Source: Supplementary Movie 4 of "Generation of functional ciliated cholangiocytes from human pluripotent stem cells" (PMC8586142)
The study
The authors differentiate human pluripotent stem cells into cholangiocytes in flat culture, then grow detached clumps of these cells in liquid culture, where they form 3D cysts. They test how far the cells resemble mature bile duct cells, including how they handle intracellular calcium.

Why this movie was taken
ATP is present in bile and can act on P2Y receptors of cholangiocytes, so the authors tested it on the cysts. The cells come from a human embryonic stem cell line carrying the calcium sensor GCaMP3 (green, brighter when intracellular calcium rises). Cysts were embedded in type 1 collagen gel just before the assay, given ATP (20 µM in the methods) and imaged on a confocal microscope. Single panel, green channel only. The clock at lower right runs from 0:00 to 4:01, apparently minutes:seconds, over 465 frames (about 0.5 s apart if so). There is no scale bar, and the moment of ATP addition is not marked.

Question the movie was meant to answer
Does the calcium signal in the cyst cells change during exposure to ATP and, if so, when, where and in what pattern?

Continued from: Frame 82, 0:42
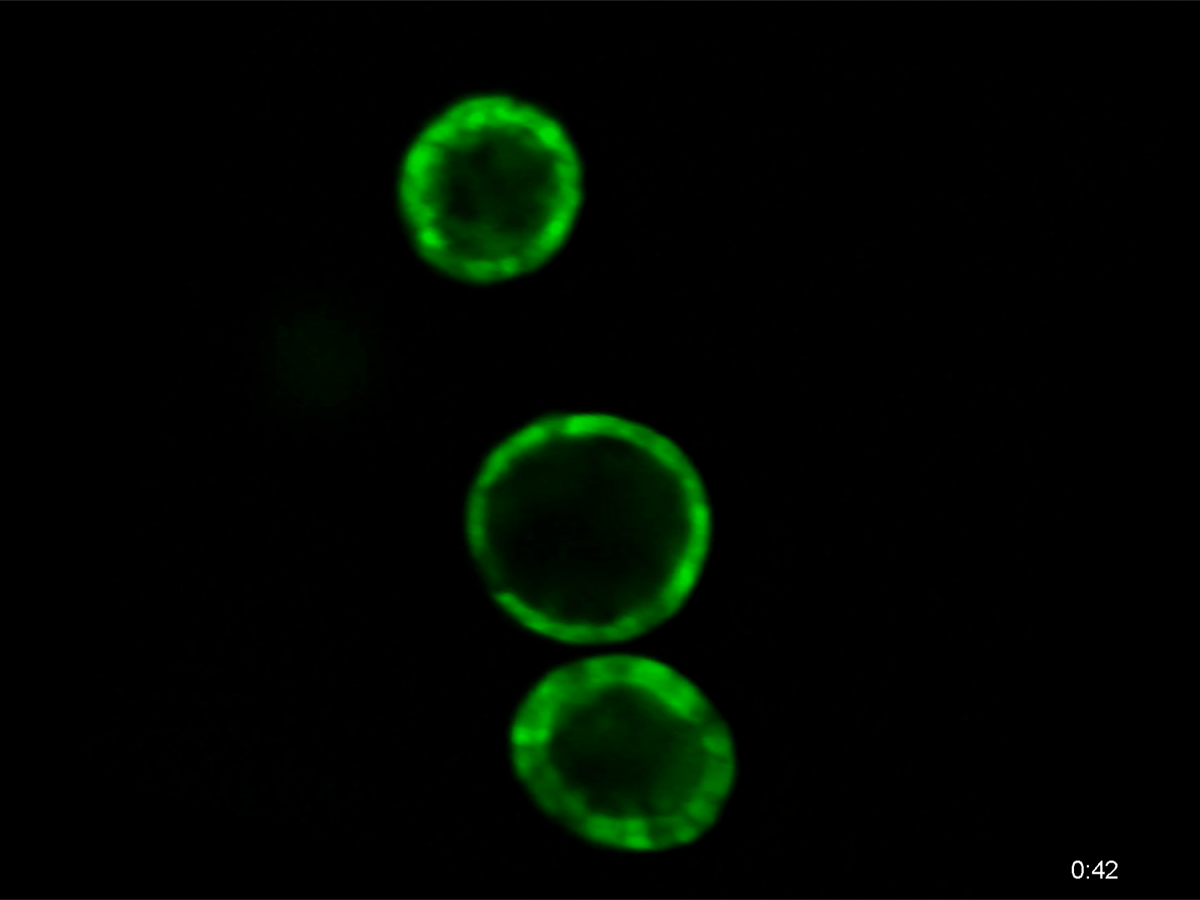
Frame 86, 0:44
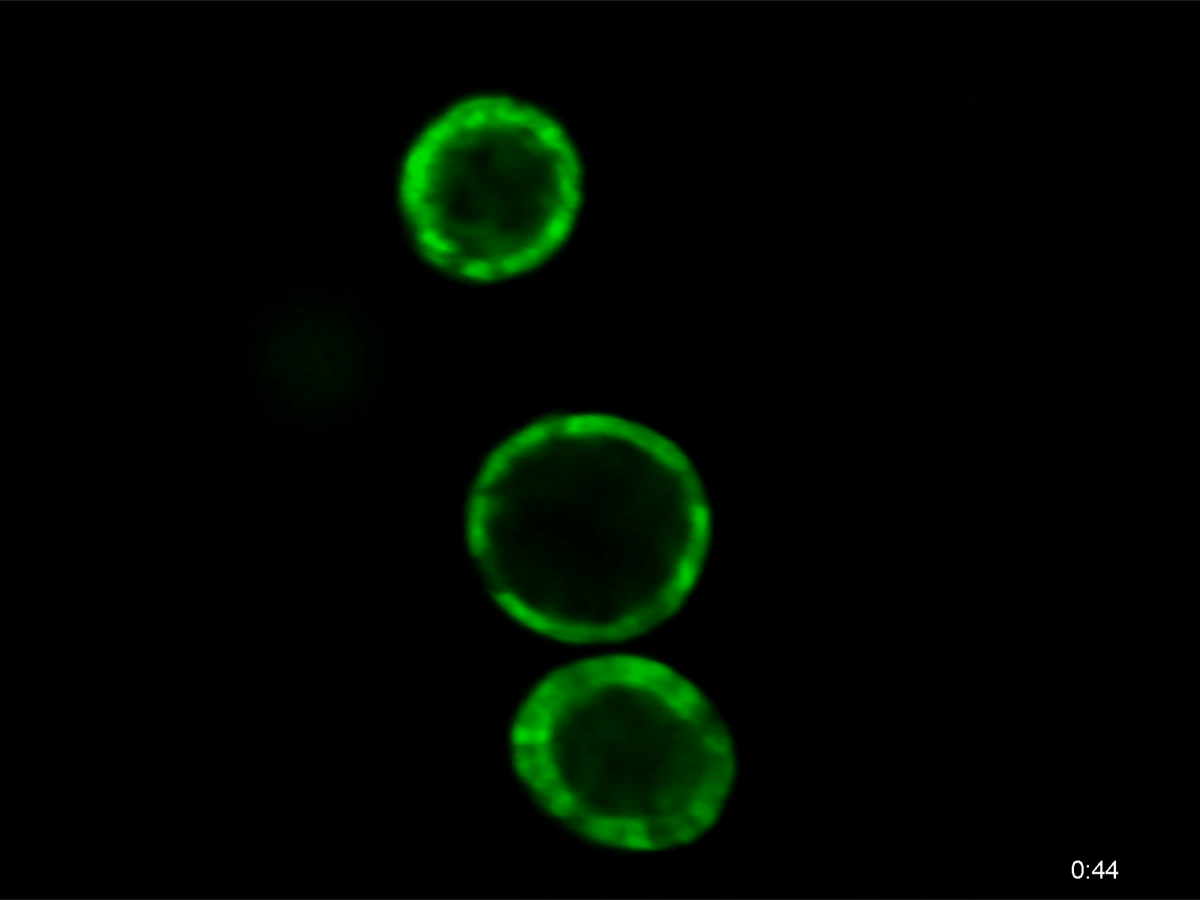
Calcium is still rising in the last cholangiocytes to be reached, while some early responders have begun to come down. In the middle cyst, cells on the far side brighten over about a second into a patch that ends sharply. The short stretch between it and the opposing front still lags, so the two fronts have nearly met without merging. If calcium or IP3 passed freely between neighbours, this gap flanked by active cells should fill quickly. Its persistence suggests weak coupling there or a less sensitive cell, though a cell with little sensor would also look dim.

In the lowest cyst, the moderately raised far wall strengthens and a compact patch appears further along it, while the edge cell stays high. On the first-responding side, GCaMP3 fades modestly, including in a spot beside the persistently dim sector. Pumps returning calcium to the stores or out of the cell probably now outpace release there. The decline is small, so the early signal is sustained for several seconds but not a fixed plateau. The uppermost cyst stays high all round.

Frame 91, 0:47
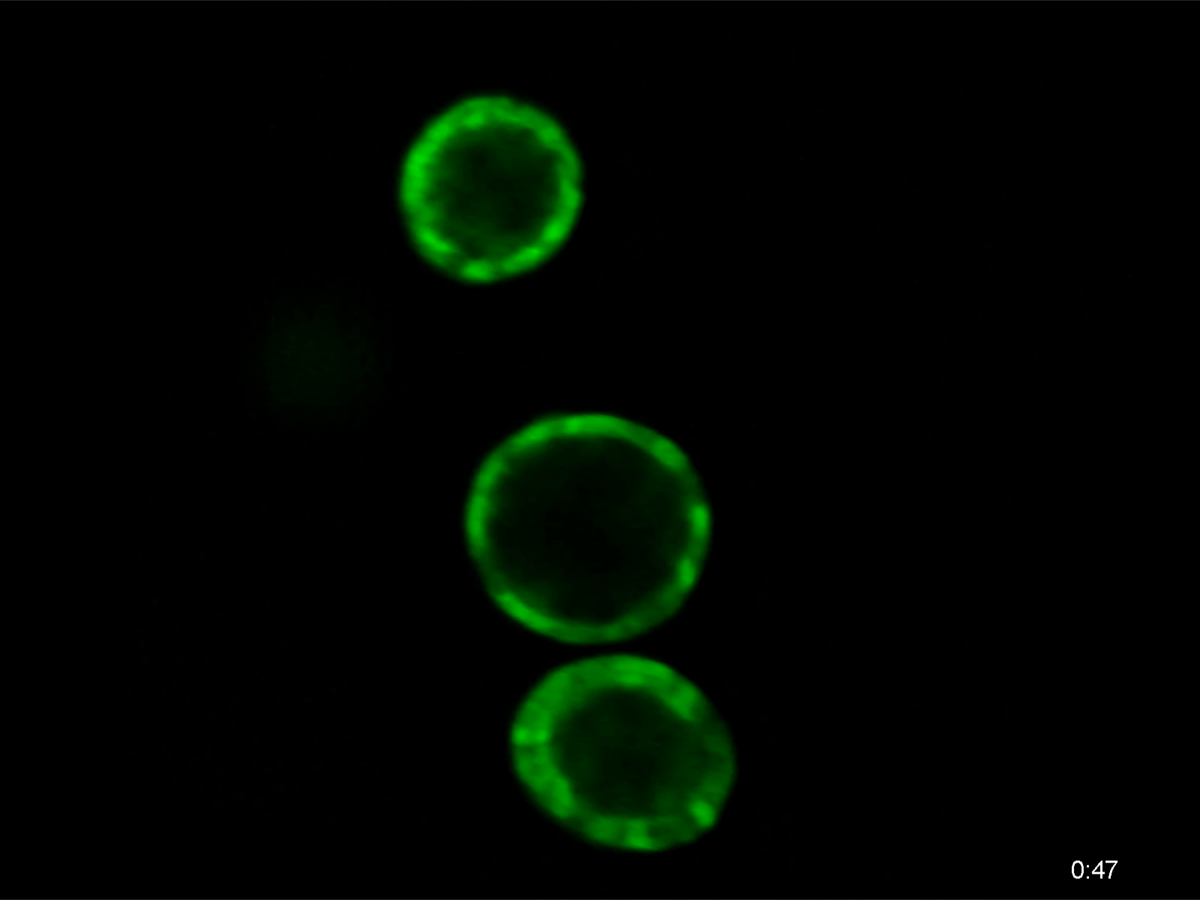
The calcium response has entered a mixed phase: the last cholangiocytes are recruited as many early ones recover. In the middle cyst, the short lagging stretch between the two fronts brightens over about two seconds, though less than its neighbours. Its cells were therefore delayed rather than unresponsive or lacking sensor, although this stretch was also dimmer at rest. Slow filling fits late ATP arrival or low sensitivity, with weak coupling still possible.

On the first-responding side of the middle and lowest cysts, GCaMP3 keeps fading along much of the wall, while a few compact spots stay high. Cells therefore differ in recovery as well as onset, probably through differences in receptor desensitisation, store content or calcium pumping. The uppermost cyst has also begun to fall, in step with the other two.

Against this decline, one compact unit in the lowest cyst flares. It is one of the first responders: it reached about three times its resting signal by 0:37, eased slightly, then climbs again from about 0:44 to more than four times rest. This looks like a second, larger release in an already active cell, while the adjoining wall keeps falling. One repeat does not make an oscillation, but the cell's stores were not exhausted by the first release.

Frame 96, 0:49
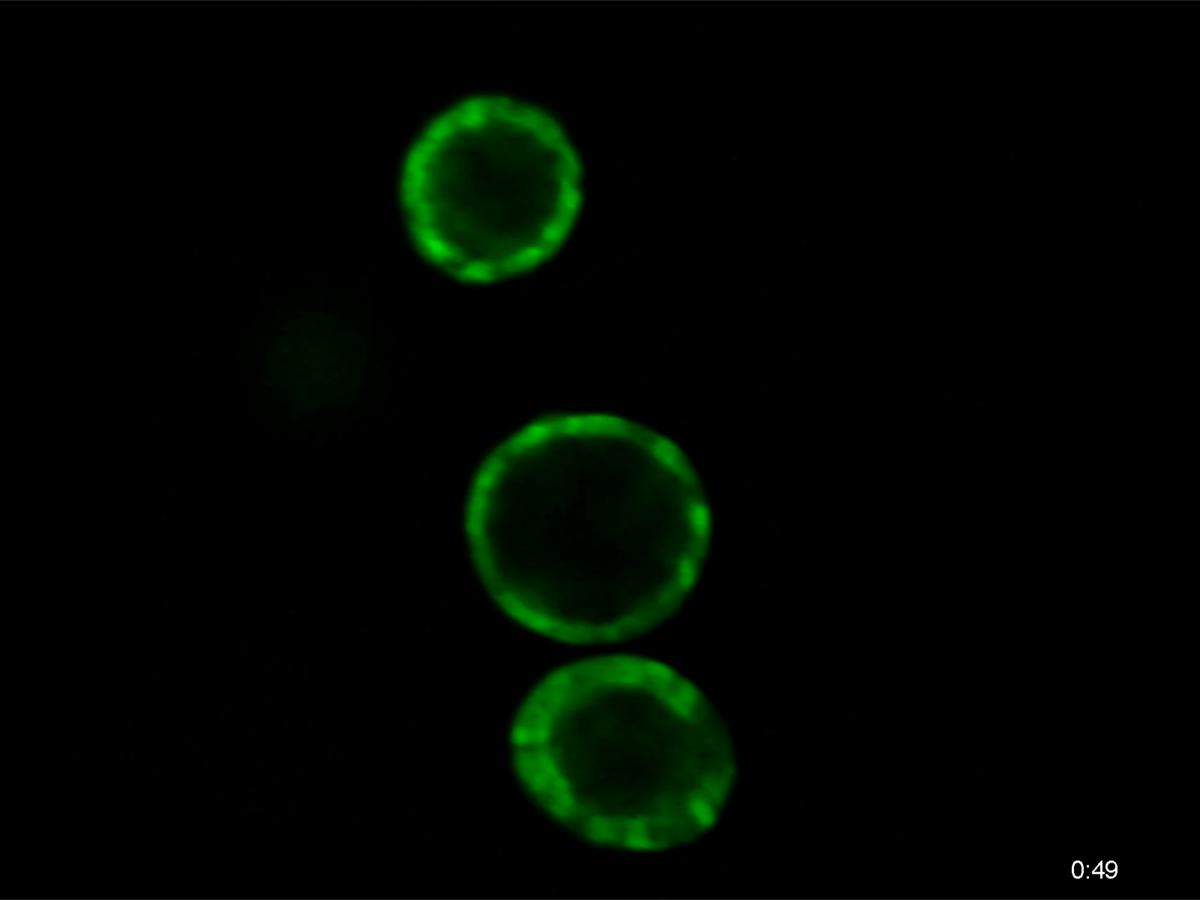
Calcium recovery now dominates in all three cysts; only the last stretch of the middle cyst is still rising, and it peaks near 0:49. In the middle cyst, the far-side cells that flared at about 0:44 are already fading, so their once sharp edge softens into the neighbouring wall. Late responders thus follow early ones into decline after a few seconds, as expected if each cell's recovery runs from its own onset, probably through receptor desensitisation, partial store emptying and calcium pumping. Bleaching is a poor explanation, because the resting signal held steady for 30 seconds.

The fall is gradual, whereas many cells rose within a few seconds: release is abrupt, but clearance is slow or still opposed by some release or entry. Compact spots on the first-responding side of the middle cyst remain high. In the lowest cyst, the unit that released twice stays above its neighbours but is past its second peak, and the narrow sector that responded weakly has returned close to rest. The uppermost cyst now falls at least as fast as the others, having lost about a third of its rise. No cyst visibly swells, so any secretion is too small or slow to see.

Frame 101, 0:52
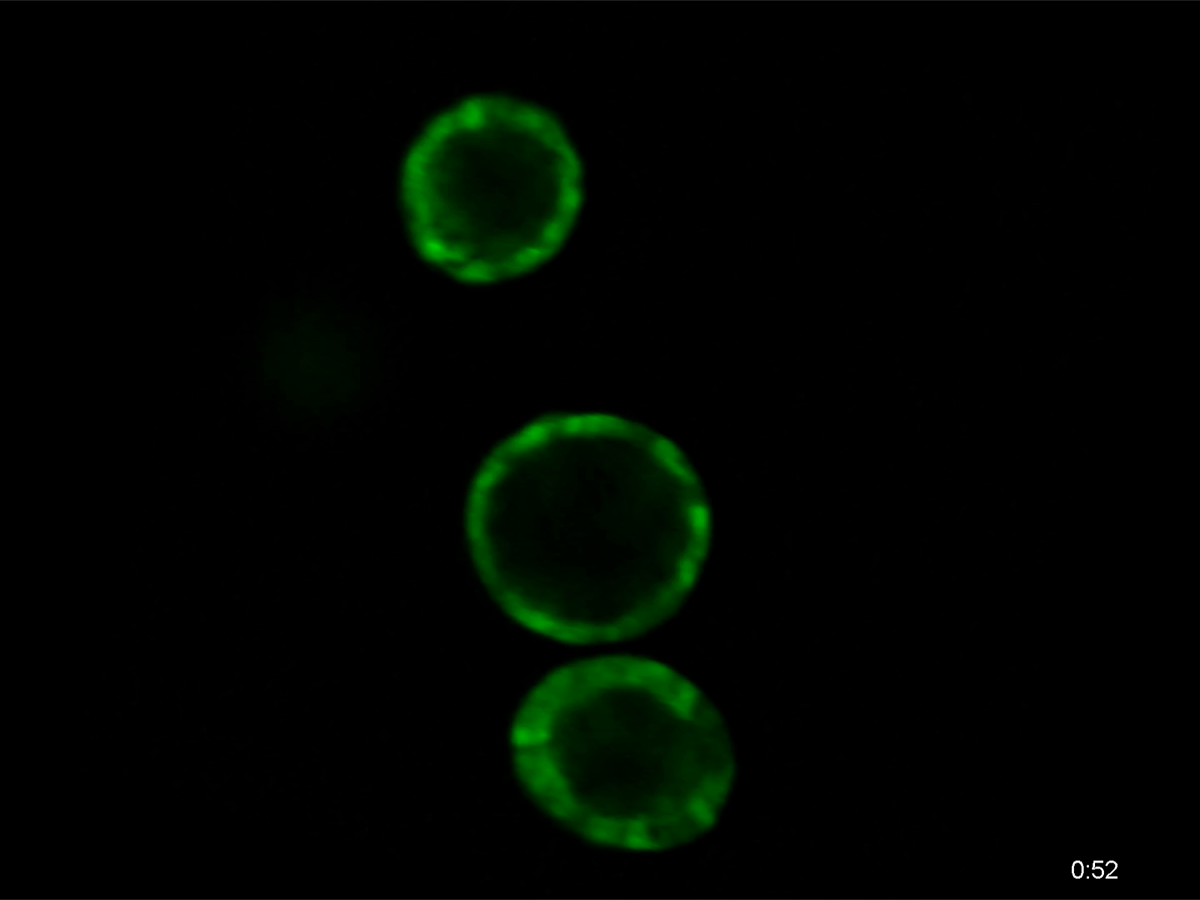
Cholangiocytes in all three cysts continue to clear calcium, with no new cell recruited and no further rise. In the lowest cyst, the compact unit that released a second time at about 0:45 fades steadily over these two to three seconds toward its neighbours' level. Its second release therefore ended within several seconds, like the first response around it, and whether it will repeat is still open.

The uppermost cyst is recovering slightly ahead of the other two: about half of its rise is gone by 0:52, against roughly two fifths in the others. Its smaller size does not simply explain this, since all three reached about four times their resting signal. The decline is uneven: GCaMP3 falls along much of the wall while a few compact spots stay brighter, so near-uniform activation gives way to cell-by-cell differences. Spots on the first-responding side of the middle cyst likewise persist. These cells may have prolonged IP3 production, calcium entry or slower pumping, but higher sensor content could contribute. The walls remain above their resting signal, so recovery is incomplete.

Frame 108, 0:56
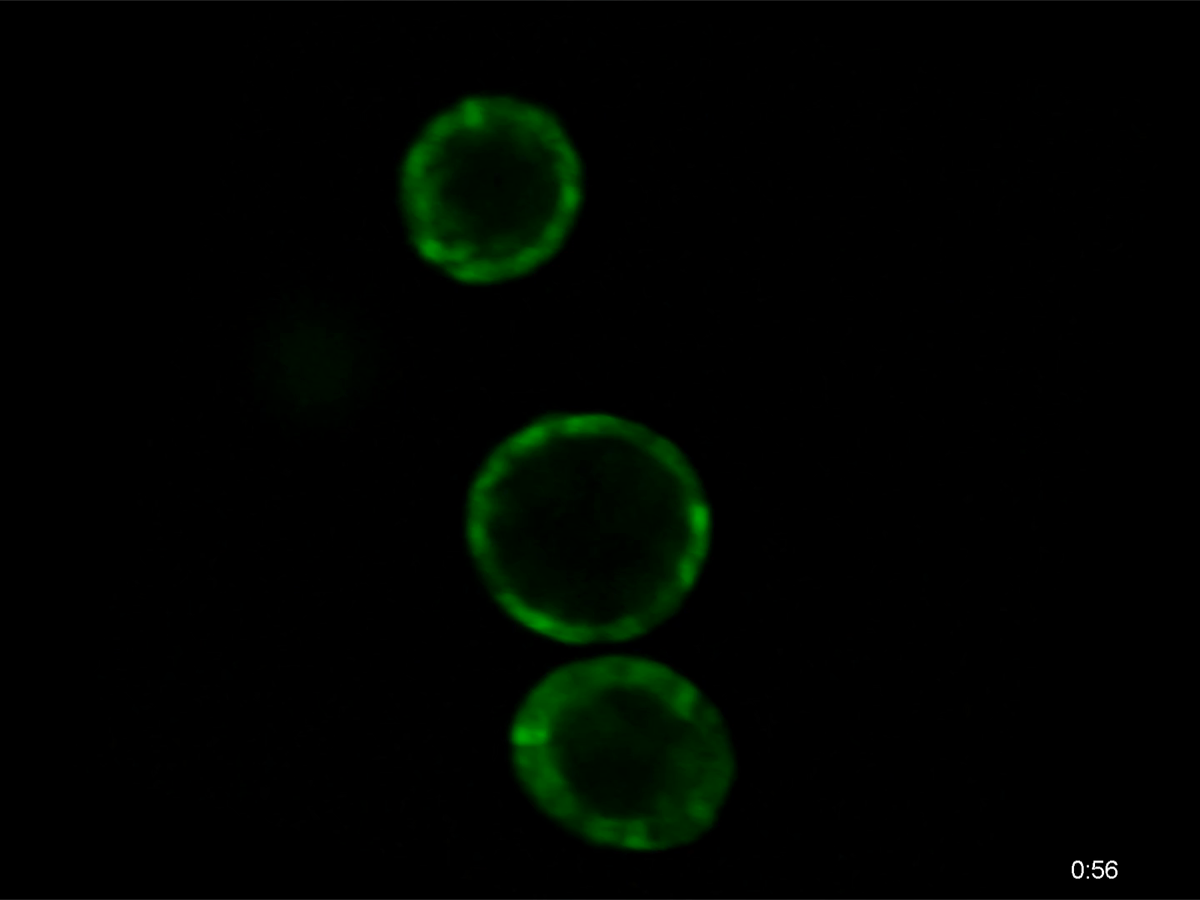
Cholangiocytes keep clearing calcium in all three cysts, and the spots that had lingered now separate into faster and slower recoverers. In the middle cyst, one persistent spot on the first-responding side fades over about three seconds almost to its neighbours' level, while another further along the same side remains bright. In the lowest cyst a compact patch also merges into the falling wall, but a unit opposite the first responders stays high, with a sharp edge against dimmer wall.

Neighbouring cells therefore seem to set their own recovery time, probably through differences in IP3 production, calcium entry or pumping. Such persistent contrast suggests that any coupling is too weak to even out calcium quickly. The slow recoverers were slightly brighter than adjoining wall at rest, by roughly a tenth to a quarter, so higher sensor content may contribute. It cannot be the whole story, because they also stand out when each is compared with its own resting signal: the bright spot in the middle cyst is still more than three times its rest, while wall beside it is near two.

The uppermost cyst fades more evenly. No clear repeated peak appears, although one end of a far-side stretch in the middle cyst has just stopped falling.

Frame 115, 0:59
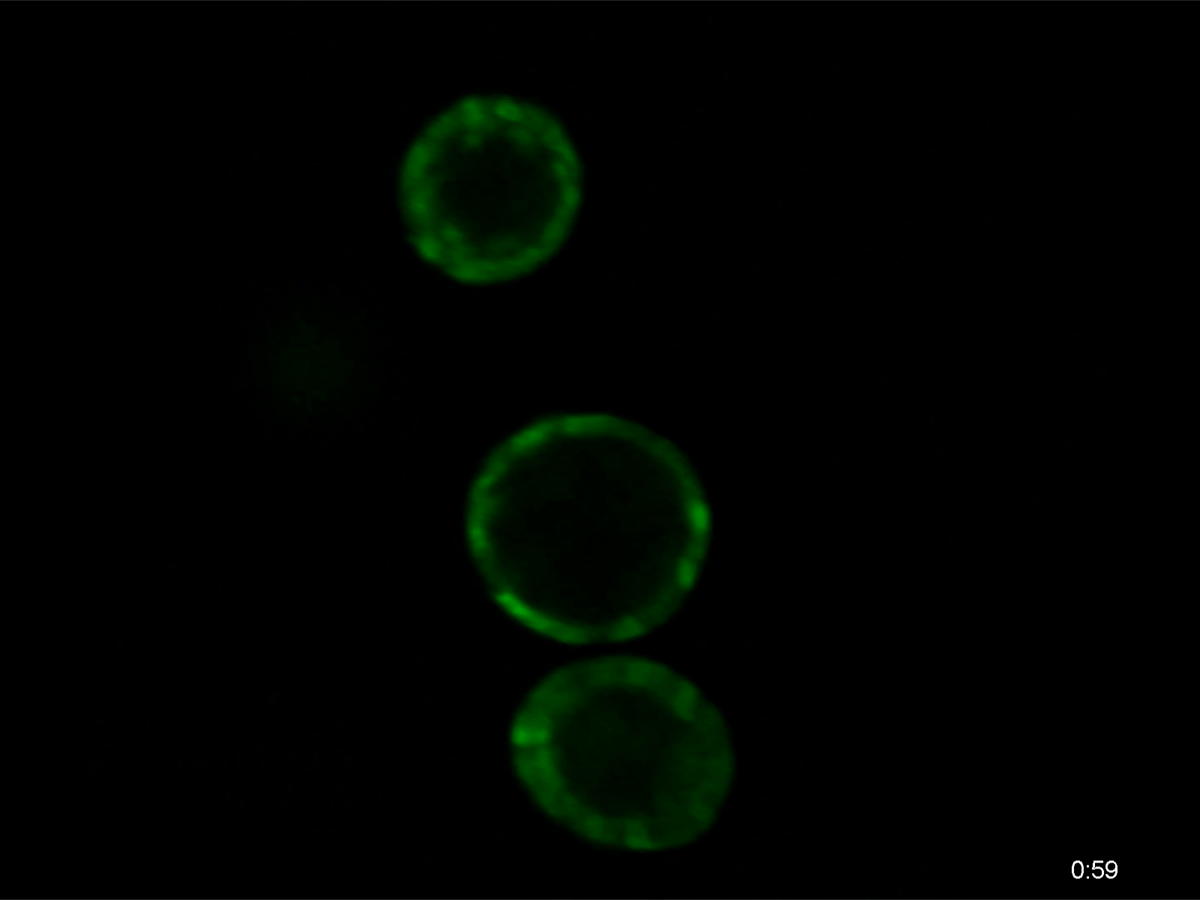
One far-side cell or small group in the middle cyst raises calcium again while most cholangiocytes keep recovering, so the decline is no longer uniform. From about 0:56, GCaMP3 brightens at one end of a stretch that was already moderately active, climbing from just over twice to nearly four times its resting signal by 0:58, and by 0:59 this end is the brightest part, with a sharp border against dimmer wall. The other end of the same stretch fades. This region had already responded in the first wave, so a second, smaller release is likely, perhaps from partly refilled stores with ATP still present. After the early second release in the lowest cyst, this is another cell that fires twice, which favours oscillation, though one renewed rise does not establish it. The sharp border again suggests that little of the signal crosses to the neighbour.

Elsewhere calcium clearance continues. In the lowest cyst, the lingering unit opposite the first responders fades but keeps its edge, so it was slow rather than locked on. The uppermost cyst dims into a mottled ring, while one early spot in the middle cyst remains high.

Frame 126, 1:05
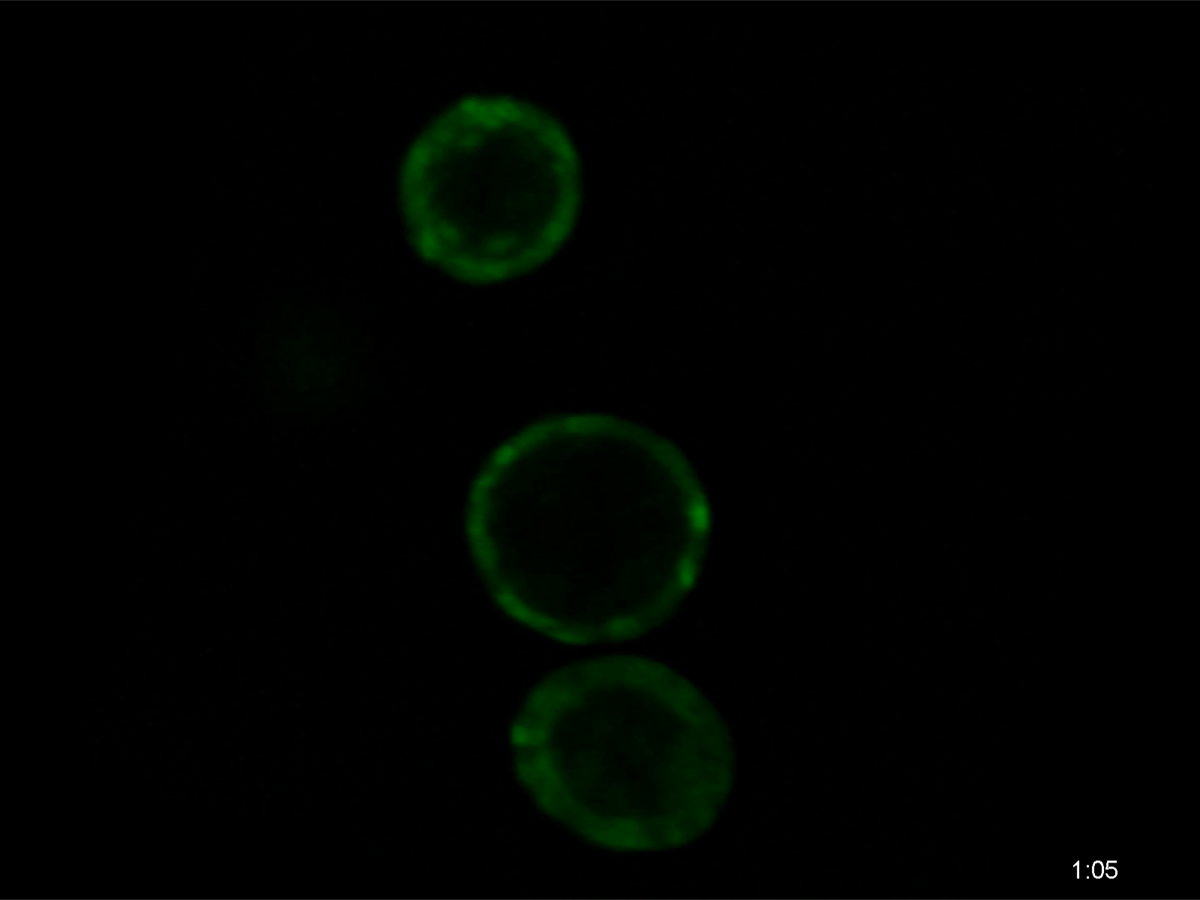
Calcium falls again in the middle cyst's far-side cell or small group, completing what looks like a second, smaller transient. GCaMP3 stays high there until about 1:01, then sinks close to its neighbours' level by 1:05, while the adjoining wall shows no matching rise. The renewed release thus lasted roughly eight seconds and stayed local, as expected if partly refilled stores released calcium under continuing IP3 production and little signal crossed to other cells. Two transients are compatible with oscillation but do not yet show a rhythm.

On the first-responding side of this cyst, two compact spots remain high as the wall between them dims, suggesting prolonged release or entry in those cells. Elsewhere in it, a small spot stands out late in the interval, too weakly to call a new release.

The lowest cyst is now nearly even: the lingering unit opposite the first responders has faded strongly, leaving slight contrast. The uppermost cyst declines slowly and remains mottled.

